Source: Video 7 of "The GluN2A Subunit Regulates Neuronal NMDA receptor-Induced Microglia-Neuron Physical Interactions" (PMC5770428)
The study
The authors use two-photon imaging of acute mouse brain slices to study how microglia, the resident immune cells of the brain, interact physically with neurons when neuronal NMDA-type glutamate receptors are activated, comparing receptor subunits, ages and hippocampal regions.

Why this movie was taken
It is a test of microglial behaviour after a local injury made with the laser, without NMDA or glutamate, in two hippocampal regions. Slices are from CX3CR1-GFP/+ mice, in which microglia express GFP (green); neurons are not labelled. Left panel: CA1. Right panel: dentate gyrus (DG). Movies are maximum projections of image stacks. The first 5 min are before the injury and the following 20 min are after it; the injury site is at the centre of each panel. The printed clock runs from 00:00 to 00:25 (hours:minutes), with 26 frames, so about 1 min apart. Scale bar 10 µm.

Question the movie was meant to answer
What do microglia and their processes do after a laser injury in CA1 and in DG, and do the two regions look alike or different in extent and rate?

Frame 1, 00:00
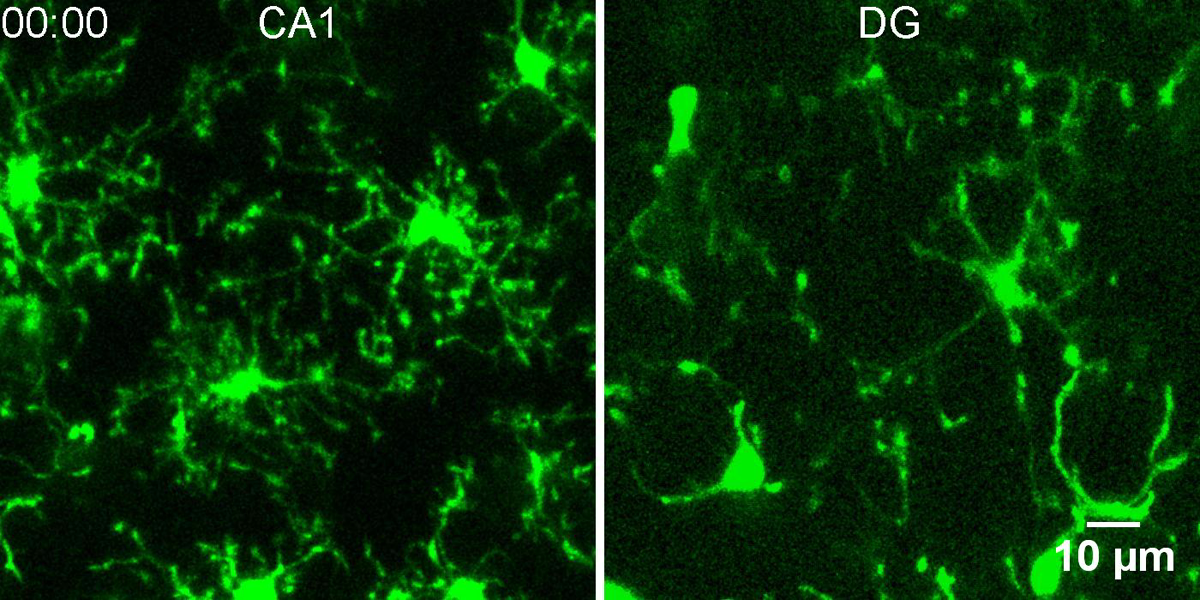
Microglia in both hippocampal regions are in their resting, surveying form, with small cell bodies and branched processes spread in several directions and no convergence on the future injury site at the centre of each panel. GFP expressed from the Cx3cr1 locus fills their cytoplasm, so it reports cell shape; the neurons, astrocytes and vessels between them are present but unlabelled.

In CA1, each cell carries a dense arbor of fine branchlets, and neighbouring arbors divide the tissue among them, so the target lies within reach of at least two cells. In DG, the visible arbors are sparser, with longer, less branched processes. Some curve around dark spaces, probably unlabelled cell bodies, and the isolated fragments are probably processes whose connections are too dim or outside the imaged stack. One DG cell already extends a thin process toward the central area.

In other work, such processes continually extend and retract while the soma stays put. Damaged cells release ATP, which with its product ADP activates microglial P2Y12 receptors and steers processes to the lesion. The laser injury will test whether this directed response works similarly in both regions, despite their different starting arbors. A single frame cannot show baseline motility.

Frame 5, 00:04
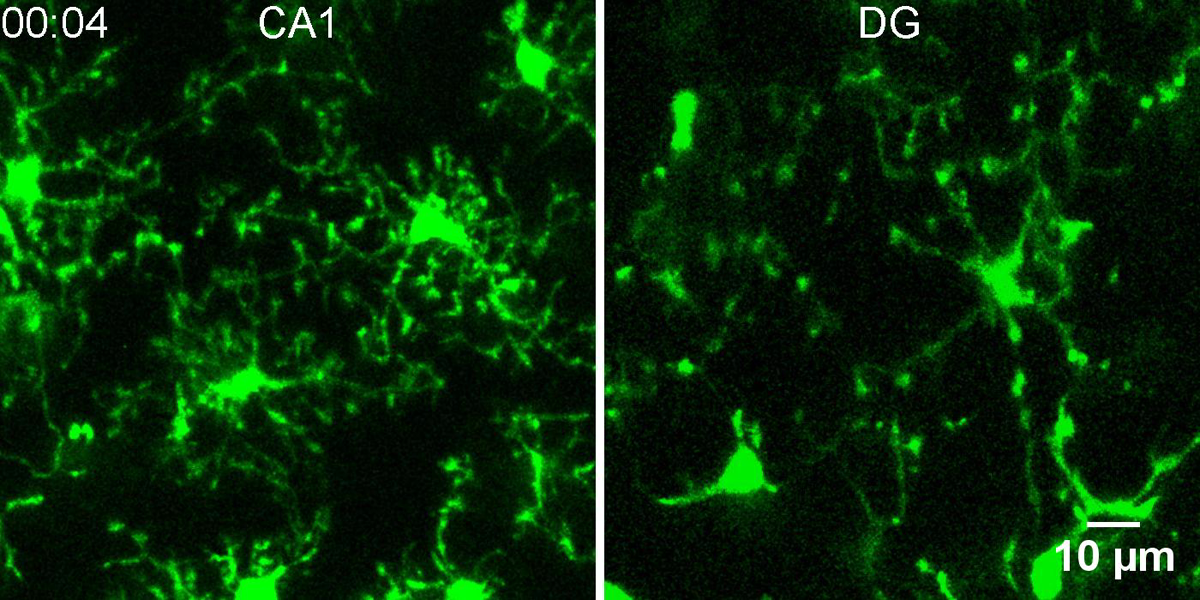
Microglia in both regions are surveying, remodelling their processes while their cell bodies stay in place. The clearest case is in DG, where the cell near the scale bar reworks both arms of its cup-shaped arbor. The longer branch of one arm shortens by about 10 µm, mostly in the first two minutes, while its sister branch sends out a fine new extension. The other arm separates from a bright swelling near the neighbouring microglia and pulls back, its end thickening into a bulb. That thickening fits cytoplasm gathering as the process shortens, probably through actin remodelling, although some movement out of the imaged stack is possible. Elsewhere in DG, fine processes appear or lengthen, so this is turnover rather than general withdrawal.

In CA1, branchlets also change: a curled process near the central area thins and reshapes but keeps its curl, and thin processes below the lower central cell lengthen. Neither region shows convergence on the centre, so the sparser DG arbors are already motile before injury. Directed movement must now be judged against this undirected baseline.

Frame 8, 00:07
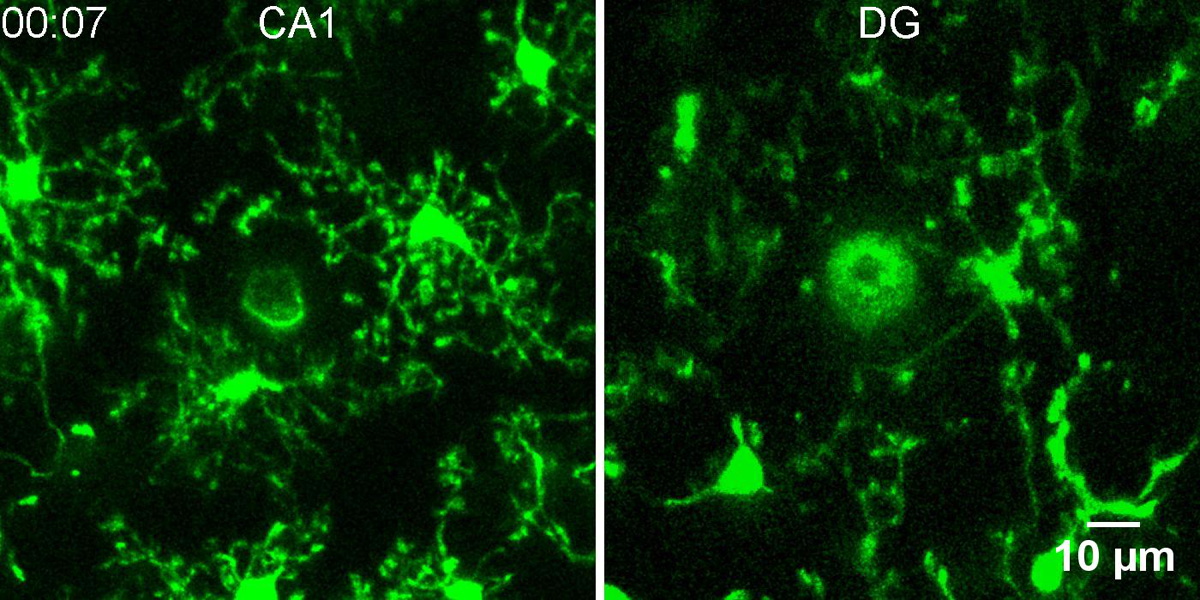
The laser has now damaged a small patch of tissue in each region, and the microglia are only beginning to respond. The round glow at each centre is whole by 00:06, within a minute and far faster than processes could assemble it, so it is probably autofluorescence of burnt tissue rather than GFP-filled microglia. It is wider in DG (about 17 µm, against 12 µm in CA1), so unequal damage could complicate the regional comparison.

The microglia also lose fine processes next to the burn. In CA1, branchlets that crossed the area just outside the glow vanish in the same minute, cutting their coverage there by more than half, while arbors farther out are unaffected. In DG, the nearest cell's process toward the centre fades into the glow. The injury probably destroyed or bleached these branches, although abrupt retraction cannot be excluded, and it leaves a cleared gap.

By 00:07, CA1 branches facing the lesion carry more swollen tips. In DG, the cup-shaped cell reverses its earlier withdrawal: one arm thickens and reaches back to the bright swelling, while a process below the lesion splays into short branches. These changes could be early purinergic responses to leaked ATP, but they still overlap baseline turnover. Cell bodies remain in place, and neither region shows clear convergence.

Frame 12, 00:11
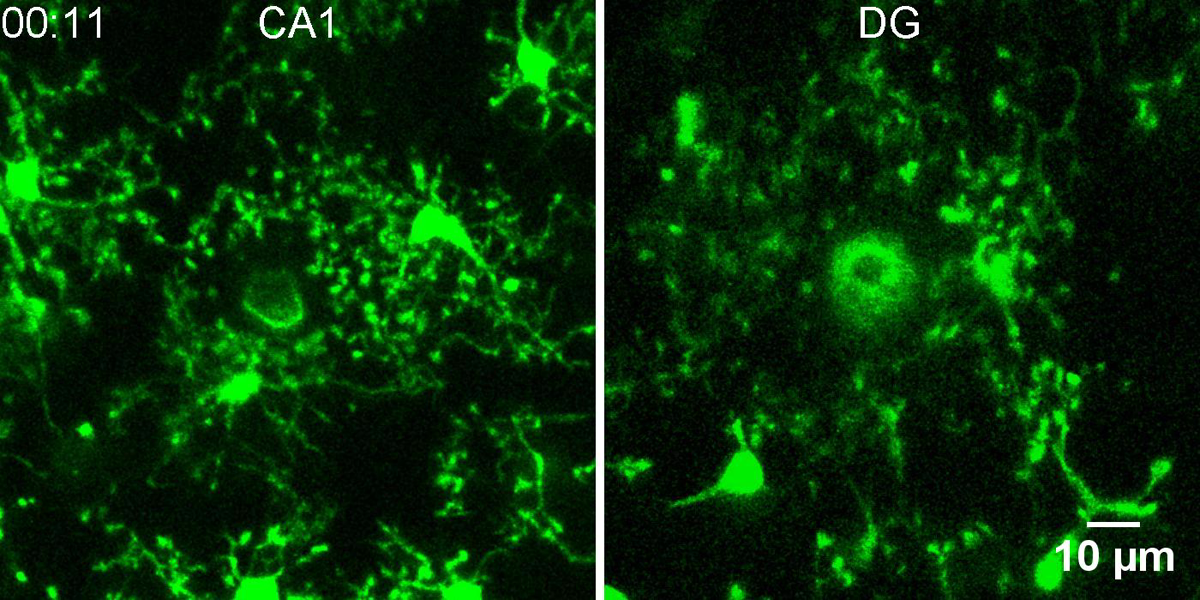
Microglia in both regions have switched from surveying to a directed injury response, which settles the ambiguity at 00:07. In CA1, the cell beside the lesion fills the side facing it with bulb-tipped processes. The cell below redeploys its arbor: fine processes grow up toward the damage while branches facing away thin out, losing about a third of their coverage between 00:08 and 00:11. Together these cells narrow the gap, but the ring is not closed.

In DG, the cup-shaped cell's thick arm divides from 00:08 into many bulb-ended branches, and the splayed process below the lesion advances several micrometres toward it. From about 00:09, many small tips also appear above the lesion and on the side opposite the nearest cell, without a visible parent soma. Processes on all sides of the DG lesion drift inward, on average about 0.3–0.6 µm per minute, with no such common direction before injury. More dark space remains around this lesion than in CA1.

ATP/ADP sensing through P2Y12 probably drives local actin growth at these tips; in cortical slices, blocking either P2Y12 or actin remodelling abolishes this response (PMC7769883). Degenerative beading is less likely, because the bulbs change position progressively and somata stay in place. The central glow barely changes, supporting burnt tissue. DG therefore responds over the same minutes, and its smaller convergence so far could reflect sparser arbors or the wider lesion.

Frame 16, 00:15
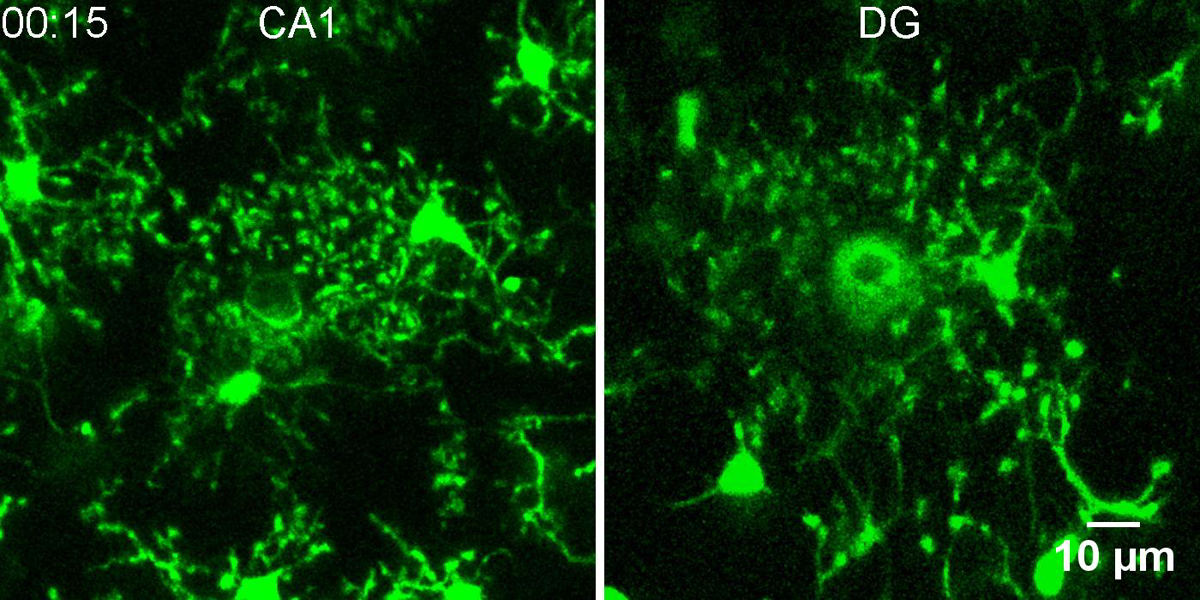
Microglia in both regions are drawing their processes into a barrier around the damaged tissue. In CA1, the cell beside the lesion sends tips over its top, filling much of the gap seen at 00:11. Many of its round bulbs become short, elongated tips close to the damage, while processes from the cell below meet its lower edge. The more distant upper cell changes little, so the strong response is local.

DG microglia are still approaching. The nearest cell trades its curled outline for a star shape with short branches toward the lesion. A chain of bulbs comes within about 10 µm of the burn's edge by 00:15; its outer bulbs probably belong to the cup-shaped cell and its inner end to the nearest cell's lower process, which it meets. On the far side, the cloud of tips without a visible parent cell grows denser, and long thin processes rise from below.

Somata stay in place, so the cells are reaching rather than migrating. A persistent ATP/ADP gradient probably steers the tips; a barrier could contain leaked debris, though that is untested here. DG converges from several sides too, but coverage close to the burn remains sparser.

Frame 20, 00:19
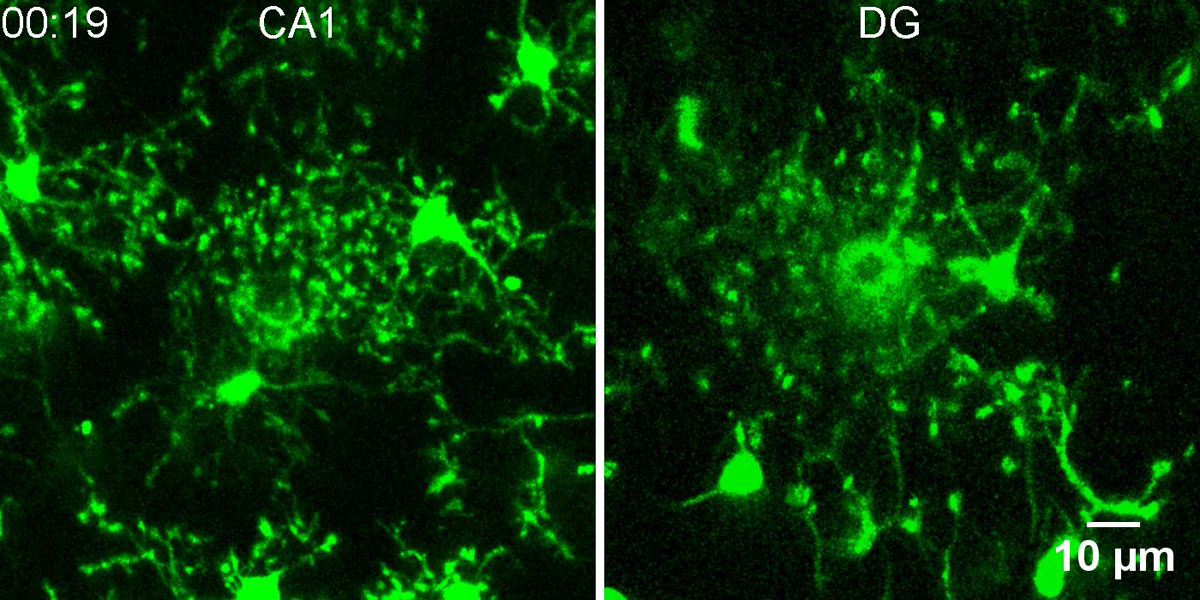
Microglia in DG now make contact with the damage, so this region is catching up with CA1. The nearest cell sends a thick process across the roughly 10 µm gap: tips gather there at 00:16–00:17, and by 00:18 they form an almost continuous bridge. By 00:19 a bright, swollen ending sits against the lesion, probably where cytoplasm has flowed into the expanding tip, while the link behind it dims. A second, long process reaches the rim from above. The soma remains in place.

The cup-shaped cell's bulbs advance little, and a gap now separates them from the inner processes.

In CA1, the cloud of tips draws inward: its outer edge thins and tips crowd the lesion's rim and begin to cover its dark centre, although in projection some may lie above or below it. Persistent attraction to ATP/ADP would explain this tightening. Both regions thus enclose damage, with DG later and more patchily.

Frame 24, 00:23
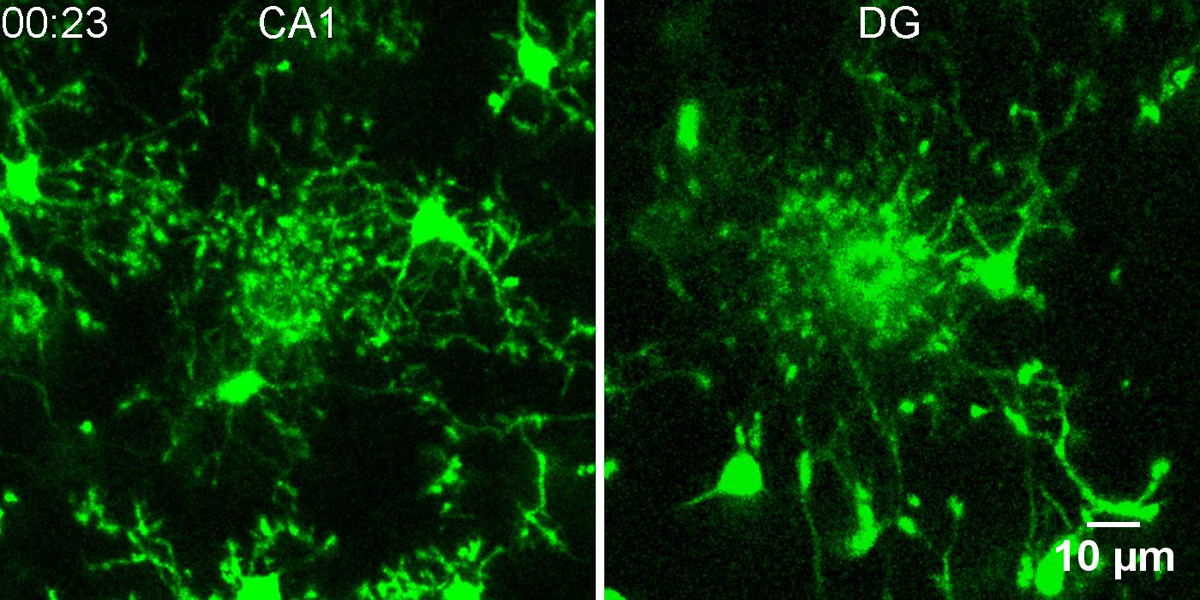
Microglia in both regions are now tightening their processes around the damage, and DG coverage has become much less patchy than at 00:19. Tips once scattered widely around the DG lesion, especially on the side away from the nearest cell, gather into a nearly continuous halo while the outlying tissue empties. One bulb on the cup-shaped cell's side advances about 5 µm in four minutes, trailing a thin link that appears to lead back to that cell, so some of its branches do keep advancing. The nearest cell's swollen ending holds at the rim, fed at least partly by an angled process that becomes clear from 00:20.

In CA1, the cloud contracts to roughly 20 µm, against 35–40 µm in DG, and tips cover much of the lesion in projection. As the bulbs move inward, thin stalks become visible behind them, running back to the cell beside the lesion.

Somata stay in place. Continued ATP/ADP attraction probably pulls tips inward in both regions, with CA1 ahead; DG's wider burn may account for part of the size difference.

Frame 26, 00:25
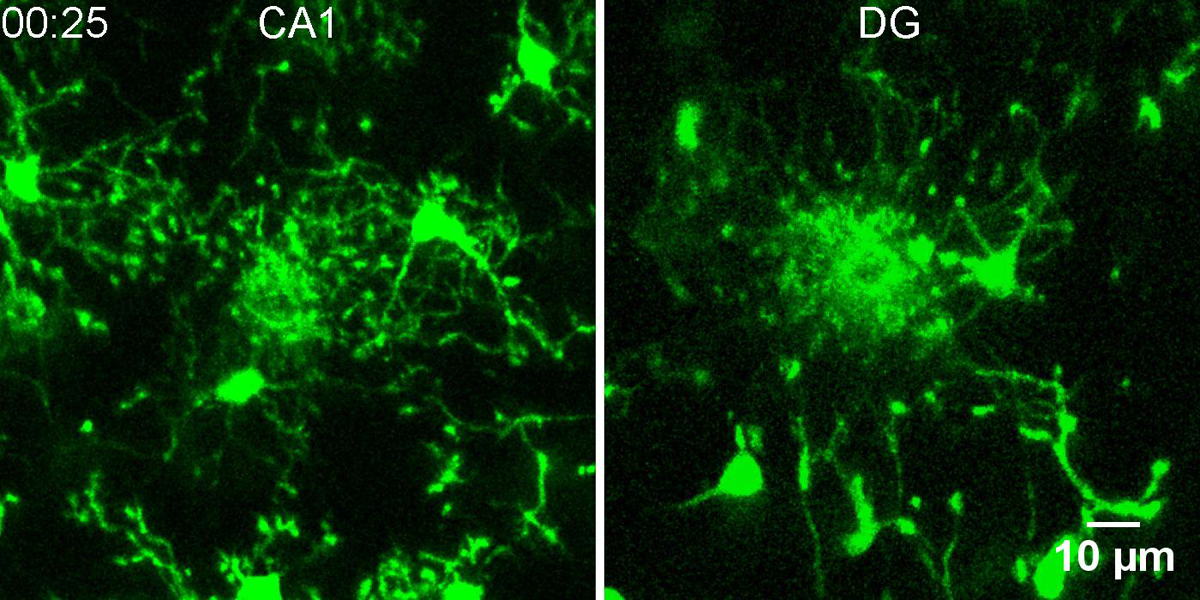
Microglia in both regions end the movie still consolidating the barrier. In CA1, tips pack into a dense cap about 17 µm across over the lesion, leaving thin processes from the cell beside it stretched behind them. In DG, separate tips merge into a halo roughly 30 µm wide. Its dim centre does not by itself show incomplete coverage, because the burn's own glow was ring-shaped from the start; that centre brightens as the halo tightens, so some tips probably now lie over it.

DG cells keep redistributing cytoplasm. The nearest cell's angled process thickens at 00:24, then dims by 00:25 as its swollen ending stays at the rim and a shorter, beaded route to the soma brightens. The cup-shaped cell loses a bulb from its arm while a process pointing to the lesion brightens to about 17 µm, probably because cytoplasm flows into it. One long process from below no longer reaches the halo, through retraction or thinning.

Both regions therefore show the same directed response with stationary somata, probably ATP/ADP-driven, within 20 minutes. DG's later, patchier closure cannot be separated from its wider burn in this single pair.

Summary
Microglia survey brain tissue with motile processes. After injury, damaged cells are known to release ATP, which, with its product ADP, can steer these processes through P2Y12; the movie shows the movement but not the signal. From 00:00 to 00:04, CX3CR1-GFP microglia in both regions remodel their branches without a shared direction. By 00:06 the laser has produced a glowing lesion, probably autofluorescent burnt tissue, and fine processes beside it have vanished, leaving a cleared gap most obvious in CA1. At 00:07 the response is still hard to separate from turnover, but by 00:11 bulb-tipped processes clearly advance on the damage. CA1 tips fill much of the surrounding gap by 00:15, crowd the rim by 00:19 and form a dense cap by 00:25, trailing thin stalks. In DG, tips appear on several sides from about 00:09, touch the rim around 00:18–00:19, then gather into a halo by 00:23–00:25. Somata stay essentially in place, so the microglia redeploy their processes rather than migrate. Local actin growth probably drives this: in cortical slices, blocking P2Y12 or actin remodelling abolishes the response (PMC7769883). The resulting barrier could contain debris.

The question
Microglia in both regions extend processes toward the lesion and gather them around it while their somata stay put. The movie answers this first part clearly: compare 00:00 with 00:15, 00:19 and 00:25. In the study's companion NMDA movie, CA1 microglia visibly spread their processes while DG microglia change little, so the injury shows that DG cells are able to make a directed response. The regional comparison is answered only partly. Both responses become directed within about five minutes and converge within 20, so kind and approximate timescale look alike. CA1 fills in earlier (00:15) and packs more tightly (about 17 µm, against 30 µm in DG at 00:25). Yet DG processes do not move more slowly: between 00:08 and 00:13 they drift inward at about 0.3–0.6 µm per minute on average, at least as fast as in CA1. DG's later closure therefore probably reflects sparser nearby arbors and longer distances rather than sluggish movement. DG's burn is also wider (about 17 against 12 µm at 00:07), and there is one example per region, so a true regional difference cannot be established.

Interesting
1. The CA1 cell below the lesion loses more than half of its branches facing away between 00:00 and 00:25, most steeply at 00:08–00:12, just as its lesion-facing side fills. It may redeploy membrane and cytoplasm, briefly leaving tissue unsurveyed. The loss is fairly certain; its cause is not. Volumetric tracing of single cells, with and without P2Y12 blockade, would test this.

2. Distance does not fully predict DG responses. The cup-shaped cell, about 65 µm away, remodels strongly, whereas the lower-left cell, about 45 µm away, changes little. In mouse cortex in vivo, processes within about 45 µm converge first, while movement beyond 50 µm follows a different, more sustained course (PMC7769883). Receptor level, cell state or arbor reach could differ, but unseen processes make this tentative. ATP-sensor imaging, P2Y12 staining of the same cells and deeper stacks would help.

3. Many tips gather on the DG lesion's far side without a visible parent soma, appearing from about 00:09 and drawing inward until 00:25. Microglia above or below the stack probably contribute, so visible somata may underestimate recruitment. I am moderately confident; sparse multicolour labelling and deeper imaging could assign the tips.

